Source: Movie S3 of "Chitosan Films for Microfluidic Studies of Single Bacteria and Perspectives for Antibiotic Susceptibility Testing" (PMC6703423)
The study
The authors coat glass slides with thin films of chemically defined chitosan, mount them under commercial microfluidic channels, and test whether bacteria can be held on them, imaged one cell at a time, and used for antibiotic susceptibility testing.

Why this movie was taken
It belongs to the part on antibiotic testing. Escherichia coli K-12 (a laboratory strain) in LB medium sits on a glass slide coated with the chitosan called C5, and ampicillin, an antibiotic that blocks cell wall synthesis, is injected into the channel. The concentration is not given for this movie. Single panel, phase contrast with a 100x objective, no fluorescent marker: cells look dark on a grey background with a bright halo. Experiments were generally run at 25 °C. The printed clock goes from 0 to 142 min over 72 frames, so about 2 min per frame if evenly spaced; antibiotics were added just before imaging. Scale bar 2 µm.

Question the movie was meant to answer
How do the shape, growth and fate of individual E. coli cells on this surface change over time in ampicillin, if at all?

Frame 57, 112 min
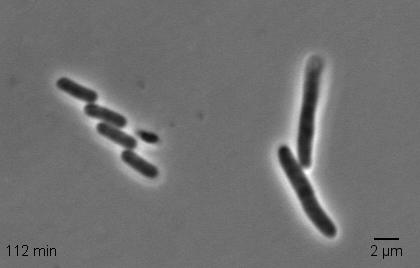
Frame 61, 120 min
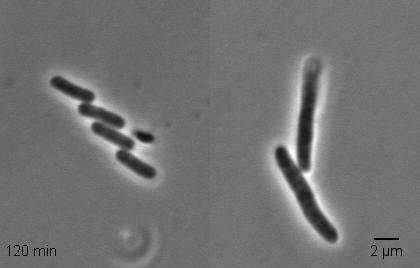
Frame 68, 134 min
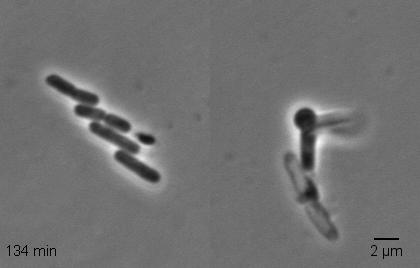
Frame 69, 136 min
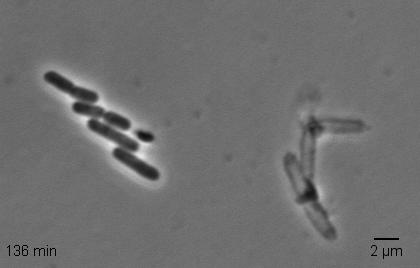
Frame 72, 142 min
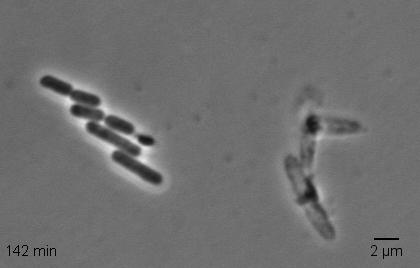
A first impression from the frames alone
The wall may fail as a ring, then hinge, rather than as one local pore. Seen: at 132 min the upper filament has a large bulge on one side and a smaller protrusion opposite it at the same axial position; the lower filament has a bulge on one side, and after lysis dense residue crosses its full width. By 134 min the upper filament's outer half has swung roughly 90 degrees, away from the side with the large bulge, while staying attached. Inference: the wall was probably cut or weakened around much of the circumference at a stalled division ring, leaving a strip of envelope as a hinge that the growing bulge wedged open. A single pore would not easily let a stiff rod fold sharply.

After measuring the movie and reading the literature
Dying bacterium folds in half at its bulge
In ampicillin, two elongated E. coli cells bulged near their middle and burst, and one of the two folded by about 90 degrees there; the pictures cannot show whether the wall broke as a ring or opened from one side.

What cannot be decided comes first. The claim that the wall fails as a ring and then hinges needs an image of the wall and frames within the 2-min gap in which the cell folds. Phase contrast gives neither, so the mechanism is untested.

What is seen: both elongated cells on the right of the movie bulge near midcell at 132 min, by about 0.8 and 0.55 µm. In one of the two, the outer half then turns by about 94 degrees, away from its bulge, and stays attached to the end. The other does not fold: its halves never differ by more than 9 degrees after lysis. With the cell in the paper's Fig. 3a, whose ghost is straight, the count is one fold in three ampicillin cells. In the ertapenem movie there is no clear case in ten hand-picked crops and one ambiguous one.

The evidence offered for a ring is mixed. The small protrusion opposite the upper bulge is within 0.5-1.7 standard deviations of edge noise, and the lower cell has none at that time. In the ten minutes before, the upper cell swells on one side only. The lower cell is less clear: it is bent, its larger side was already raised, and its opposite side shows about two standard deviations of swelling at frames 64-65. After lysis the lower ghost and the Fig. 3a ghost have dense material on both sides of midcell, which fits a ring but also spilled contents. Notably neither of these two cells folded. No narrowing marks a division ring beforehand; position near midcell is the only sign of one.

I prefer a defect that begins on one side and widens until the remaining envelope bends, at about 55%, against 25% for a ring with one strong sector, which predicts almost the same pictures. The base of the bulge is 0.6-0.9 µm long, so a single tiny pore is not the natural alternative, but the hole itself is not visible. The outer half had been out of focus since about 102 min, so it was probably loose, and flow may have helped turn it.

The nearest paper opened, PMC8372035, already describes beta-lactam bulges from wall holes that grow to about a micrometre. The source paper reports the septal bulge and lysis. What remains is one filmed fold; two likely earlier descriptions were not opened. The file is also a two-panel composite, so the dividing cells at left are probably the untreated control.

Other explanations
1. Ring-like weakening at a stalled division site with one sector kept as a hinge (the first reader), about 25%. For: near midcell in 2 of 2 cells; two-sided residue in 2 ghosts; about 2 SD opposite swelling in the lower cell before the burst; transverse dark band at frames 66-67. Against: early swelling clearly one-sided in the upper cell; no local narrowing beforehand, though a ring need not narrow; the lower cell and the Fig. 3a cell show two-sided residue yet did not fold. A ring with one weakest sector predicts nearly the same pictures as a widening hole.
2. Wall severed, halves held only by membrane, bulge or debris, about 15%. For: the outer half joins through the dark bulge in frames 68-72 and the wall is invisible. Against: the ghost keeps its angle (172-176 deg), which sticking to the surface would also give.
3. Artefact, or fold mainly due to flow on an unattached half, about 5%. For: the half was out of focus since about 102 min, flow was not measured. Against: bulges and ghosts persist over frames, and the panel seam is far from these cells.

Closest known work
Nearest, opened: PMC8372035 (passages). Same: beta-lactam bulging, swelling over minutes and lysis in E. coli, also under ampicillin; modelled as a wall hole that keeps growing, characteristic defect radius about 1 µm; multiple bulges rare. Differs: no passage read treats a fold at the bulge or a ring cut.
PMC13423804 (passages opened). Same: the division site is a weak place, lysis there depends on division. Differs: PBP1b mutants under osmotic shock, no ampicillin fold in passages read.
PMC10269673 (abstract opening only): FtsE overexpression gives midcell bulging.
PMC9111525 (opened, no match for bulge terms).
Yao 2012 and Chung 2009, the likeliest places for a prior description, are cited by PMC8372035 but were not opened; so absence of the fold from print is not established. What is left as new: one filmed fold of about 94 degrees away from the bulge.

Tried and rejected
Opposite protrusion at 132 min, three thresholds: 0.5-1.7 SD, not confirmed. Clean one-sided start in both cells: rejected, clear in the upper cell only. Constriction before bulging: none resolved. Repeat of the fold in S4: 0 clear of 10 hand-picked crops; dumbbell cell 'a' keeps a large side bulge without folding to 90 deg (by eye), cell 'd' is ambiguous. Bulge width at frame 68 (21 px in one row) as proof of a large hole: dropped, because the row may include the joint and a sphere can overhang its hole. Pale outer half against dark inner half at frame 68 (-6 vs -62 grey levels) as proof of separate compartments: dropped, that half is out of focus and moving. Tests needed and not possible here: wall label, FtsZ or amidase marker, frames between 132 and 134 min, flow measurement, a second ampicillin movie. S2, S5 and S6 not opened: none is listed as drug-treated.

